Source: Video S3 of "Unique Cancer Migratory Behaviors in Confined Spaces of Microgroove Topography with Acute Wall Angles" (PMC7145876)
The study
The authors cast PDMS substrates with microgrooves (100 µm wide, 40 µm high) whose walls meet the floor at angles from 60° to 120°, coat them with fibronectin, and compare how normal and cancerous human mammary epithelial cell lines migrate along the wall edges and on flat surface.

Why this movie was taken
It is the example of normal cells (MCF10A, untreated) along an obtuse angle wall; companion movies show vertical and acute walls and cancer cells. The exact angle is not given. It is transmitted-light time-lapse with no fluorescent marker, 10× objective, started about 24 h after seeding. Single panel: a strip with the groove structure running horizontally; the lines and grey band are not labelled in the frames. Slanted grooves have an obtuse edge on one side and an acute edge on the other. Images every 5 min; printed clock 0:00 to 6:50 (h:min). Scale bar 100 µm.

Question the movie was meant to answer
How do normal cells move when they are along an obtuse wall: how fast, how far in one direction, and with what shape?

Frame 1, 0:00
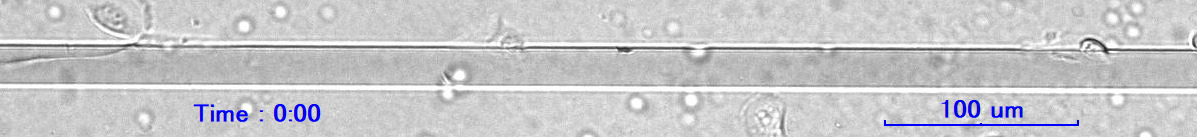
These are MCF10A cells, non-cancerous human mammary epithelial cells, filmed sparse enough to migrate singly. On fibronectin, such cells are known to bind through integrins, push out a lamellipodium by Rac- and Arp2/3-driven actin polymerisation, and pull the rear forward by myosin II contraction. On flat surface the protruding front can form in any direction, so paths tend to wander. A wall edge may restrict where adhesions and actin bundles form, biasing protrusion along one axis; the experiment asks how strongly an obtuse, gently bending edge does this.

The grey band is about 21 µm across. If it is the 40 µm-high wall seen in projection, the wall leans about 28° from vertical, an angle near 118°, though the frame does not say which border meets the floor. About a day after seeding, several cells already lie at one border. Toward one end, a spread cell sits beside it, next to a long, thin process on the band that may or may not be its own; midway, a flat, faint cell straddles it. Toward the other end, a compact, thick cell body has a low, thin extension along the border, suggesting alignment, and the rounded margin of another cell shows at the field edge. One spread cell lies off the band, on flat surface. A single frame cannot tell front from rear, so direction and speed remain open.

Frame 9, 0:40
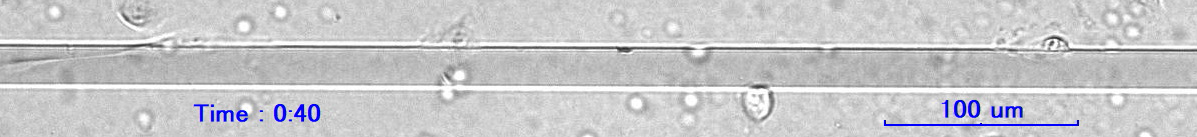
Two border cells are crawling the same way along the edge, so front and rear can now be assigned. The compact cell moves toward its low extension, making that the leading lamellipodium. It ruffles on both sides of the border while the thick body follows with a rounded rear and no long tail, advancing about 20 µm in 40 min (roughly 30 µm/h). This fits actin-driven protrusion coupled to steady myosin-driven rear retraction, though neither is labelled. The midway cell travels nearly 30 µm but briefly stretches across the border, so this edge guides its path without holding it in an aligned shape, probably because adhesions can form on both surfaces.

The cell on flat surface becomes triangular, meets the opposite border and compacts there by 0:40, perhaps through rear retraction; rounding for division is less certain.

The rounded margin at the field edge slips out of view within minutes. The long, thin process stays on the band while the spread cell draws away from the border, so it probably belongs to a separate cell.

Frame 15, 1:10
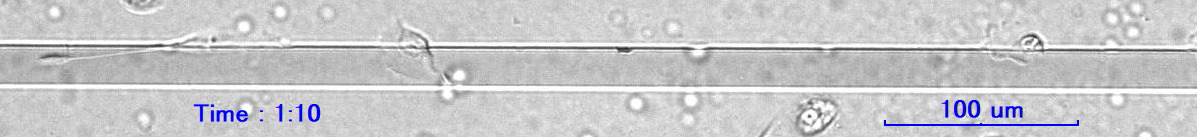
The edge guides travel without forcing cells to align. The midway cell covers about 23 µm (roughly 45 µm/h) with a low lamella leading, yet its rear is drawn into a taut arc across the border by 1:00. By 1:10 the arm on the flat surface has shortened, while the one on the band still ends near the opposite border, a retraction probably delayed by a persistent adhesion. The compact cell slows, its body advancing only about 12 µm. Its front briefly pulls back around 0:50 and then re-extends, so protrusion is fluctuating without reversing polarity.

The long, thin cell on the band draws its bulb-ended rear toward its forked tip at the border, supporting a separate cell heading the opposite way; the edge sets an axis, not a direction.

The cell at the opposite border leaves it and crawls almost out of view, so the division suggested earlier is unlikely. The nucleated cell now below that border is a different one, entering from 0:55.

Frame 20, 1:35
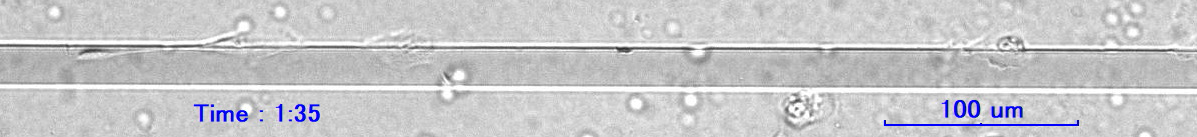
The midway cell releases its holdfast but does not spring forward, so rear retraction alone is not setting its speed. Its arm across the band holds until about 1:20 and is gone by 1:25, which supports the earlier idea of a persistent adhesion. Its body creeps only about 5 µm while the taut arc dissolves into a low, flat shape about 35 µm long on the border. Probably the freed membrane and relaxed tension feed spreading rather than travel.

The compact cell keeps its polarity, advancing about 11 µm (near 27 µm/h) behind a fluctuating lamella. The long, thin cell draws its rear in by about 20 µm (near 50 µm/h) while its thin front broadens toward the midway cell; the two have not yet met.

The nucleated cell below reaches the opposite border, and its nucleus stops moving after 1:25. Its straight trailing edge then loosens into a new thin margin, perhaps the start of repolarisation. Another cell's margin appears at the far end of the edge.

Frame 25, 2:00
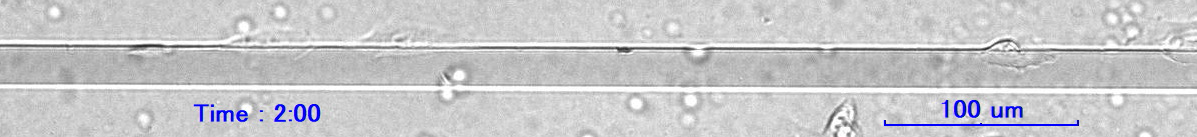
The compact cell is probably reversing polarity: it had led toward the midway cell, but its body stalls, with net movement of only a few µm. Its lamella on the band dominates the old front at 1:40, then projects from the former rear by 1:50. By 2:00 the old front has drawn in to a smooth, rounded margin. Rac-driven protrusion may have weakened there as contraction took over. No neighbour touches it, so contact is an unlikely trigger; the edge evidently does not lock direction.

The midway cell stops travelling and instead spreads both ways along the edge, nearly doubling its length from about 36 to 67 µm while its nucleus stays put. Protrusion at two opposed ends, probably with adhesion at both, would explain alignment without net travel. The long, thin cell gathers in its rear by about 27 µm (near 65 µm/h) while its front spreads only a little, so it shortens; a gap of several µm still separates them.

The cell at the opposite border does repolarise. It stretches between a pointed rear and a new lamella, then its body jumps about 12 µm within 5 min as the rear lets go, probably by adhesion release, and it turns off the border toward the edge of view. The newcomer at the far end spreads across both sides of the edge.

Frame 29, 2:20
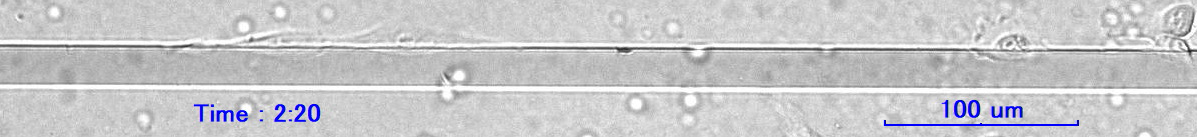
The compact cell's reversal has failed, so the earlier call of reversed polarity should be read as a transient switch. Its body moves about 5 µm away from the midway cell and stops by 2:10. Ruffling lamella then surrounds it, and by 2:20 protrusion is strongest on the old front while the opposite side draws in. Two fronts probably compete for Rac-driven actin assembly, so the cell spreads and loses its domed profile without travelling.

The long, thin cell keeps retracting its bulb-ended rear, about 23 µm in 20 min (near 70 µm/h), until the bulb thins into its spread front. That steadiness suggests continuous contraction rather than sudden release. Its front now abuts the near arm of the midway cell, so contact is likely. The midway cell meanwhile sends its far arm along the edge, away from this neighbour, reaching nearly 100 µm in total length with its nucleus still.

At the far end, two nucleated cells enter side by side. The one on the border loses most of its lamella on the band and shows a sharply curved rear. Its flat-surface neighbour spreads a broad, low lamella ahead of both. Their close apposition may be cadherin-based, but no division is visible.

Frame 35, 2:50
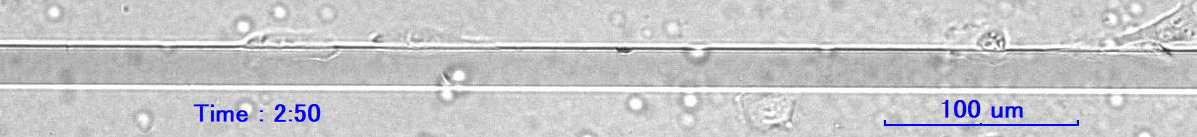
The compact cell has restored its original polarity and resumed travel toward the midway cell, which supports a transient competition between two fronts. Its body pauses until 2:30, then its rear draws in sharply and it advances about 11 µm by 2:50 (near 33 µm/h) behind a lamella on the flat surface. It thickens again, probably as myosin-driven contraction gathers the rear.

The midway cell becomes a true spindle and then loses it. Its far arm keeps extending along the edge until 2:30–2:40, when the cell is about 110 µm long and still not travelling. Both ends then draw in, leaving about 67 µm by 2:50 and a gap between it and the long, thin cell. Retraction at the free end as well as the touching one points to whole-cell contraction or adhesion loss; contact inhibition alone would not explain it. The long, thin cell pulls its rear in by about 37 µm, slowing as it becomes a compact cell about 50 µm long, ruffling onto the band.

At the far end, the border cell's rear advances about 11 µm as its body flattens, while its flat-surface neighbour becomes pointed beside it. A thin front extends along the edge ahead of both, probably the neighbour's. A new cell crawls in below the opposite border, its thin lamella preceding its nucleus.

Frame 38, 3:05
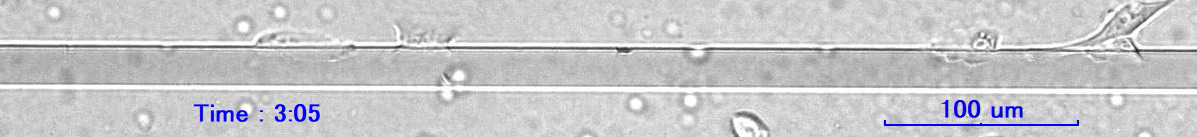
The two far-end cells now advance as a pair, and the edge draws the flat-surface cell into line. The border cell's taut rear, stretched across the border, moves about 15 µm in three nearly even steps (near 60 µm/h), favouring continuous contraction over sudden release, while a low lamella appears on the band. Its neighbour's nuclear region moves farther, roughly 25 µm, as its front tapers along the edge and its rear stays drawn out behind. Their rear margins meet at a shared corner by 3:05, consistent with adhesion between them, although mechanical coupling is unproven.

The compact cell advances only about 4 µm as protrusion shifts from the flat surface to the band. The midway cell draws in both ends by 2:55, halving its length without net travel; retraction of its far end weakens contact inhibition as the sole explanation. The formerly long, thin cell follows by about 6 µm.

Below the opposite border, the cell retracts its lamella, becomes a thick oval and moves away, partly out of view; division is not shown.

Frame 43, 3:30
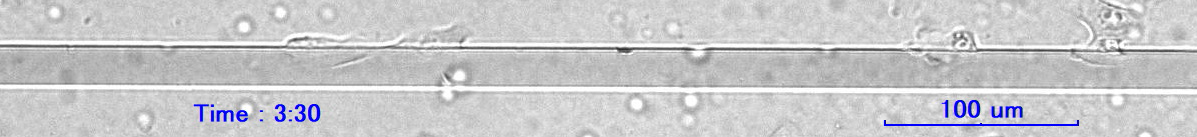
The far-end pair stalls, and its flat-surface member loses its hold on the edge, so its earlier alignment was only transient. Its tapered front snaps back roughly 20 µm between 3:10 and 3:15, probably by adhesion release; by 3:20 its drawn-out rear has also come in, leaving a broad, rounded cell. The border cell's taut rear creeps forward less and less and stops by about 3:20. It stays against its neighbour while a lamella persists on the band, so the two are probably restraining each other, though this is untested.

The compact cell, unaccompanied, keeps its polarity: its nucleus advances about 11 µm (near 28 µm/h) behind lamellae straddling the border.

The formerly long, thin cell's rear advances about 16 µm (near 40 µm/h) while its lamella on the band narrows to a point. From 3:15 the midway cell tapers toward it, its far end still anchored, and their tips appear to meet by 3:30. This renewed approach further weakens contact inhibition as the cause of the earlier withdrawal.

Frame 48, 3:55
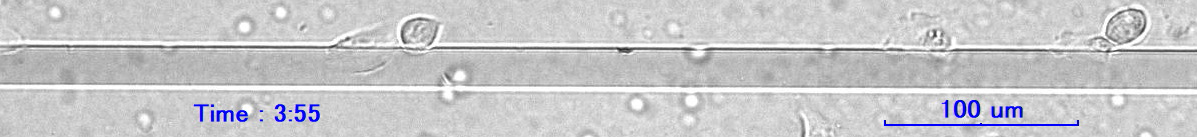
Two cells leave migration and round up, probably for mitosis. The midway cell gathers in its margins from 3:40 and the far-end flat-surface cell loses its drawn-out arm; between 3:50 and 3:55 both become smooth, thick bodies about 20 µm across. In mitotic cells, adhesion disassembly, RhoA-driven cortical contraction and osmotic pressure produce this shape [PMC4696517]. The far-end cell's paired nucleolus-like spots are no longer clear, but chromosomes are unresolved, so detachment remains possible. Neighbours stay spread, which argues against a field-wide disturbance.

The formerly long, thin cell keeps drawing its rear in, about 24 µm in even steps (near 57 µm/h), so its contraction continues as its neighbour rounds. The compact cell keeps its polarity, its nucleus advancing about 14 µm (near 34 µm/h). The far-end border cell loses its lamella on the band, protrudes along the edge and shifts about 6 µm, so the restraint suggested earlier may be easing. From 3:45 a new cell's lamella enters along the edge behind the formerly long, thin cell, straddling the border. Below the opposite border, another cell's pointed margin enters.

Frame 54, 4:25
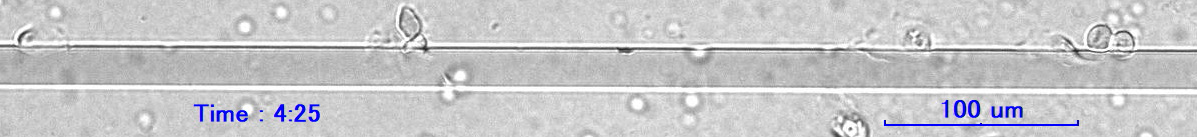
Both rounded cells divide, confirming mitosis and ruling out simple detachment. The midway cell stays spherical until 4:15 and is two cells by 4:20, separated across the edge. By 4:25 its flat-surface daughter has elongated, while the other looks flatter at the border, probably re-forming adhesions. The far-end cell settles onto the edge by 4:10 and cleaves by 4:25, with its daughters side by side along the edge. Actomyosin-ring constriction would produce both furrows, and spindle orientation normally sets their planes. The two different axes suggest this edge does not dictate division orientation.

The far-end border cell's nucleus advances about 15 µm by 4:15, then nearly stalls with its rear taut across the border. Its rounded neighbour moves the same way, about 10 µm, so the two hardly separate; the weakly attached mitotic cell may be towed, though contact pulling is not shown. The compact cell keeps its polarity but slows, advancing about 10 µm (near 20 µm/h). The formerly long, thin cell's rear retraction also slows after 4:05. The cell entering along the edge comes fully into view, its lamella ahead of a curved rear (near 50 µm/h).

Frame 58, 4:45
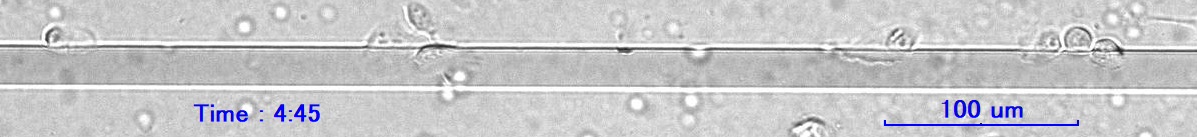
The new daughters return to interphase shape at different rates, and the border gives them somewhere to spread. The midway cell's border daughter is a small bump at 4:30, then pushes lamellae onto the band from 4:40 and lies stretched along the edge by 4:45. Its flat-surface sister flattens but keeps a pointed end toward it, perhaps a remaining bridge. At the far end, one daughter spreads over the border while the other stays round. Integrin re-engagement and renewed Rac-driven actin assembly probably drive this spreading. That pair also shifts roughly 10 µm toward the far-end border cell as its taut rear draws in; adhesive pulling is possible but untested.

The compact cell keeps its polarity, its nucleus advancing about 8 µm (near 25 µm/h) as protrusion shifts from flat surface to band. The newly entered edge cell moves steadily at about 42 µm/h, front and rear matched, while the formerly long, thin cell stalls.

The cell below the opposite border turns out of view without crossing it.

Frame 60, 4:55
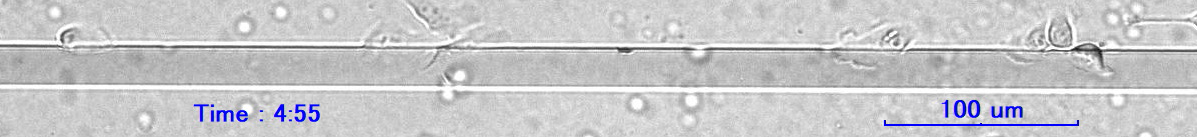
The far-end cells now travel as a unit, which strengthens the case for adhesive coupling. The border cell's nucleus and both daughters behind it each shift about 8–9 µm in 10 min (near 50 µm/h), in similar steps, without gaps opening. Pulling by the leader is plausible, but each could also crawl by itself. The round daughter ends its mitotic rounding: it becomes pointed by 4:50, then elongates at right angles to the edge by 4:55. Its sister, astride the border, forms a taut trailing arm onto the band. Cortical relaxation and renewed adhesion probably allow both shapes, so daughters beside the same edge need not align with it.

The midway daughters flatten further, the border daughter losing its thick profile and extending thin processes onto both surfaces; any remaining bridge is unresolvable.

The edge cell that entered earlier keeps near 50 µm/h, lamella and rear advancing together, whereas the compact cell creeps about 4 µm and the formerly long, thin cell stays stalled. A thin process extends into view on flat surface beyond the trio.

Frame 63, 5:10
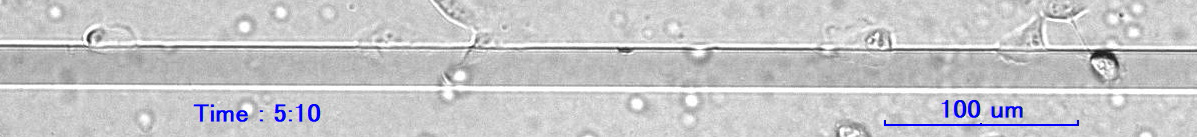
The far-end unit breaks up, so the coupled travel noted earlier was brief: the daughters separate across the edge while the border cell's nucleus stalls. The flat-surface daughter moves away from the edge, widening after 5:00, but a corner still joins the border cell's tall, straight rear and may be holding it back. Its sister draws in its arm and gathers into a thick body on the band. A thin strand between them lengthens to nearly 20 µm by 5:10, probably a persistent cytokinetic bridge, though a membrane tether is possible.

The midway daughters instead shift together by about 12 µm toward the compact cell, joined by a tapered margin as the band process shortens, consistent with a lasting connection.

The compact cell's rear advances about 11 µm and its nucleus about 8 µm while its front barely moves, so contraction outpaces protrusion and it shortens. The edge cell that entered earlier still matches front and rear, near 50–55 µm/h. The formerly long, thin cell stays stalled. A new cell enters below the opposite border.

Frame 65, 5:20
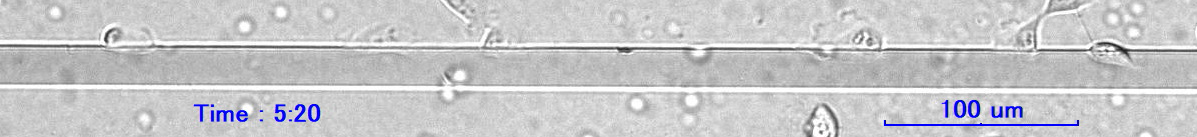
The far-end band daughter re-engages the edge, while its strand to the flat-surface sister persists at nearly 20 µm, supporting a lasting bridge. From a thick, rounded body it flattens along the border by 5:15, then straddles it by 5:20, about 25 µm long and tapering onto the band. New adhesions probably drive this spreading, though the tethered sister may also be pulling. That sister moves farther out of view, still cornered to the border cell, which advances only about 3 µm as its lamella on the band withdraws.

The midway daughters part between 5:15 and 5:20, so their connection was not lasting. The border daughter, its band process gone, keeps a taut rear and low front along the edge and moves about 6 µm toward the compact cell.

The compact cell speeds up (nucleus near 44 µm/h) behind a ruffling lamella on flat surface. The edge cell that entered earlier holds near 50 µm/h. Ahead of it, the formerly long, thin cell spreads its margin toward it, nucleus still.

The newcomer below becomes pointed toward the opposite border, suggesting polarisation.

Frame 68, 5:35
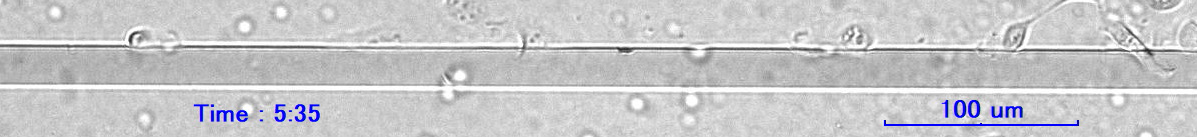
The border geometry again permits an oblique shape: the far-end band daughter stretches across the edge, roughly doubling its length to about 40 µm by 5:35. Its pointed process lengthens on the band while its body flattens and spreads onto the flat surface. Its other end tapers toward the sister; the strand between them shortens to about 13 µm and is last whole at 5:30, with only a stub on the sister at 5:35, so tension from it can no longer be the main pull. The border cell's upright rear becomes a thinning tail to the departing flat-surface daughter, while its nucleus advances about 6 µm, consistent with continuing adhesive resistance.

The midway border daughter is now the fastest, moving about 20 µm (near 80 µm/h). Its nucleus jumps first and its rear follows, becoming a taut arc across the edge as it slows. Its sister spreads a lamella behind it.

The compact cell slows (near 20 µm/h) as a broad flat-surface lamella forms, then largely withdraws. The edge cell that entered earlier keeps near 50 µm/h, and the formerly long, thin cell flattens further along the edge toward it. The newcomer below leaves view by 5:35, so its pointed shape did not lead to travel toward the opposite border.

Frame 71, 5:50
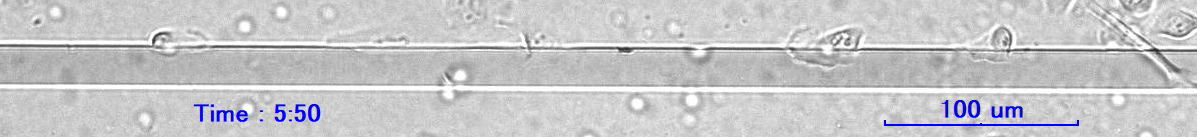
The border cell breaks free of its departing neighbour without springing forward. The tail between them thins until 5:45 and is gone by 5:50. The border cell's rear then rounds while a lamella widens on the band, yet its nucleus advances only about 6 µm in small steps (near 25 µm/h). The tail was therefore probably no longer the main brake.

The band daughter stretches further across the edge, from about 40 to 70 µm, and its tip reaches the opposite border. Both ends extend while its sides become straight and narrow, suggesting protrusion and anchorage at each end with tension between. A cell can thus span this wall as well as follow its edge, although its body has not crossed.

The compact cell spreads a broad lamella onto the band by 5:45 and over both surfaces by 5:50, but its nucleus advances only about 6 µm: protrusion is outpacing translocation. The midway border daughter stalls behind its taut arc. The edge cell that entered earlier keeps near 50 µm/h. A nucleated cell enters on flat surface at the far end, becoming pointed.

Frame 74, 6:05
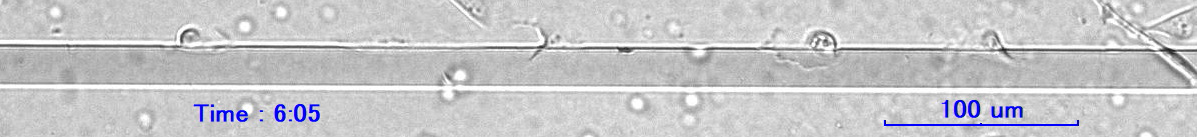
The far-end band daughter begins to shift its whole stretched body along the wall while still spanning it. Its band end advances first, by about 10 µm along the opposite border, and its crossing point follows the same way. Its end on the flat surface holds until 6:00, then draws in roughly 10 µm by 6:05 as the process on the band thickens. Anchorage at the new end followed by rear release would explain that order, with contraction probably moving cytoplasm onto the wall. The neighbouring flat-surface cell becomes triangular, its tip extending to the daughter's flank; adhesion there is possible.

The compact cell resumes efficient travel: its nucleus advances about 11 µm (near 45 µm/h) as its angular rear draws in, rounding the body behind a lamella still spread on the band. The border cell stays near 20 µm/h, exchanging its band lamella for one on flat surface while its rear tapers across the edge.

The midway border daughter's taut arc advances again (near 33 µm/h), ending its stall. The edge cell that entered earlier remains steadiest, near 50–55 µm/h.

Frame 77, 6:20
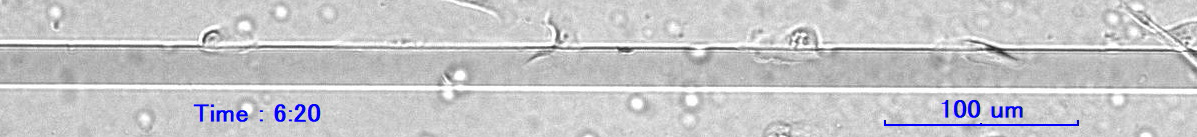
The far-end band daughter slides along the wall as a stretched bar rather than contracting to one side or completing a crossing. Its crossing point shifts about 11 µm along the edge and its flat-surface end about 9 µm (near 40 µm/h) as its band end leaves view. The triangular neighbour's tip stays against its flank and a thin margin emerges on the far side of it, so the two overlap; that cell's nucleus moves about 7 µm toward the edge. This supports close contact, though cadherin adhesion is unproven.

The border cell trades travel for elongation. Its upright flat-surface part collapses toward the border while its tail on the band hardly moves, leaving a spindle lying nearly along the edge. A persistent rear adhesion with tension along the axis would explain this, so alignment can arise here without faster migration.

The compact cell keeps near 43 µm/h; its flat-surface lamella billows at 6:10 and then withdraws without disturbing nuclear advance. The midway border daughter's taut arc slows (near 28 µm/h) as its hooked flat-surface arm shortens. The edge cell that entered earlier holds about 45 µm/h. A new cell enters below the opposite border.

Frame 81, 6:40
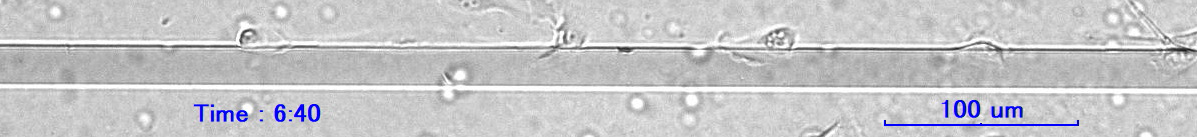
The edge cell that entered earlier shows the most persistent migration this edge supports: its rear advances about 20 µm and its front about 17 µm (roughly 50–60 µm/h) while it stays short with a curved rear. Protrusion and contraction therefore remain coupled without elongation. The compact cell advances about 12 µm (near 37 µm/h); its flat-surface lamella billows by 6:25–6:30 and withdraws, while its front extends along the border.

The border cell's alignment proves temporary. Its tail draws in about 7 µm and its front also retreats, leaving a low, shorter cell with little net travel, probably as anchorage weakens at both ends. The midway border daughter stalls as its taut arc breaks into an irregular, spreading shape, suggesting relaxed rear tension; its sister's ruffling margin approaches.

At the far end, the stretched daughter gives up its span. Its process on the band bends and thins at 6:25 and is gone by 6:35, while its thin arm on the flat surface remains, running down to the edge. By 6:40 a granular body lies on the band at the arm's base. It is probably the daughter's own body, though the triangular neighbour overlaps there and could contribute. The cell below the opposite border narrows to a point and largely leaves view.

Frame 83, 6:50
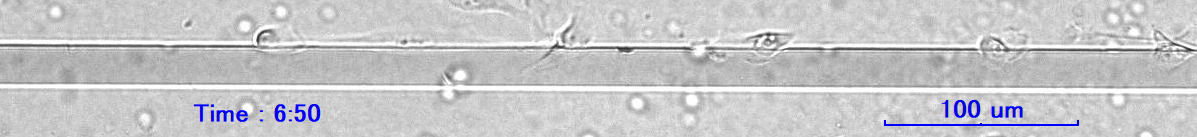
The border cell reverses polarity. Its former front draws in by about 12 µm, the body thickens by 6:45, and by 6:50 a new lamella extends about 13 µm over both surfaces toward the far end. Probably contraction took over the old front as Rac-driven protrusion rose at the rear; no contact precedes the switch.

The compact cell still advances (nucleus about 5 µm, near 31 µm/h), but its lamella largely withdraws and its pinned rear becomes a point. The midway border daughter stretches obliquely across the edge without travelling. At the far end, the stretched daughter's long flat-surface arm snaps back by more than 10 µm between 6:45 and 6:50, probably by adhesion release, into a body straddling the edge, so its long stretch ends beside the edge where it began. A faint margin extends from this cluster along the edge toward the border cell.

The edge cell that entered earlier keeps near 50 µm/h, short and curved at the rear, and closes to about 10 µm from the flattened, formerly long, thin cell, so how it responds to contact is not seen. Overall, this obtuse edge supports persistent runs but does not impose them: speeds are commonly 20–60 µm/h, with stalls, reversals and oblique shapes.

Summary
MCF10A cells crawl on fibronectin, probably by coupling actin-driven lamellipodia to integrin adhesion and myosin-driven rear retraction, though no molecule is labelled. The wall edge gives them an axis of travel but does not fix their direction, polarity or shape. The compact cell stalls near 2:00, briefly forms a competing front and slips back about 6 µm. It recovers its original polarity by 2:50 and keeps it to the end. The midway cell stops at about 1:35, stretches along the edge to about 110 µm by 2:30–2:40 without travelling, then collapses to about 40 µm by 2:55. The long, thin cell gathers in its rear until about 4:05, stalls, and later flattens along the edge. The midway cell and a far-end cell round up by 3:55 and divide by 4:25 on different axes, and their daughters respread within about 30 min. One far-end daughter then spans the wall to the opposite border (5:20–6:20) but retracts; no completed crossing is seen. The cell whose lamella enters along the edge at 3:45 runs steadily until the end, whereas the far-end border cell reverses by 6:50 without visible contact.

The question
The movie answers partly. Single cells moved along the edge mostly at 20–60 µm/h, with stalls and short bursts. The compact cell covered about 165 µm net in one direction over 6:50 (near 24 µm/h), including about 120 µm after 2:20 without visible reversal. The edge cell covered about 125 µm (near 51 µm/h; 4:25–6:50), a minimum because the movie ends mid-run. Travelling cells were mainly short, often with curved rears and lamellae over both surfaces; long spindles and oblique stretches went with little travel. In the companion vertical-wall movie, two MCF10A cells ran without stalling at about 60–70 µm/h in a fixed teardrop shape, one for about 400 µm, so the obtuse edge looks like a weaker guide. This agrees with earlier work in which non-cancerous prostate cells polarised less along sloped walls than upright ones [PMC5484713]. Few, chosen cells and no flat-surface comparison keep this tentative.

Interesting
1. Division may reset direction. The midway mother had travelled away from the compact cell but stopped about two hours before rounding; its border daughter travelled back toward the compact cell, about 75 µm from 4:25 to 6:50. The change is clear, but its cause is uncertain from one lineage, since the mother's polarity had already lapsed and a neighbour lay on the other side. Track many divisions with nuclear and centrosome markers, alongside undivided cells.

2. The steadiest fast run came from a short cell with a curved rear, while two spindles, the midway cell at 2:40 and the border cell at 6:20, travelled little. Efficient front–rear coupling may matter more than elongation. I am moderately confident of the contrast, not of a rule. Correlate aspect ratio with speed in many cells, image actin and myosin II, and use graded ROCK or myosin inhibition.

3. The far-end daughters stayed joined by a strand until 5:30, over an hour after cleavage, so an unsevered bridge may influence early migration. The strand is visible, its identity only probable. Label midbody and membrane, then cut the strand by laser and look for recoil or changed speed.

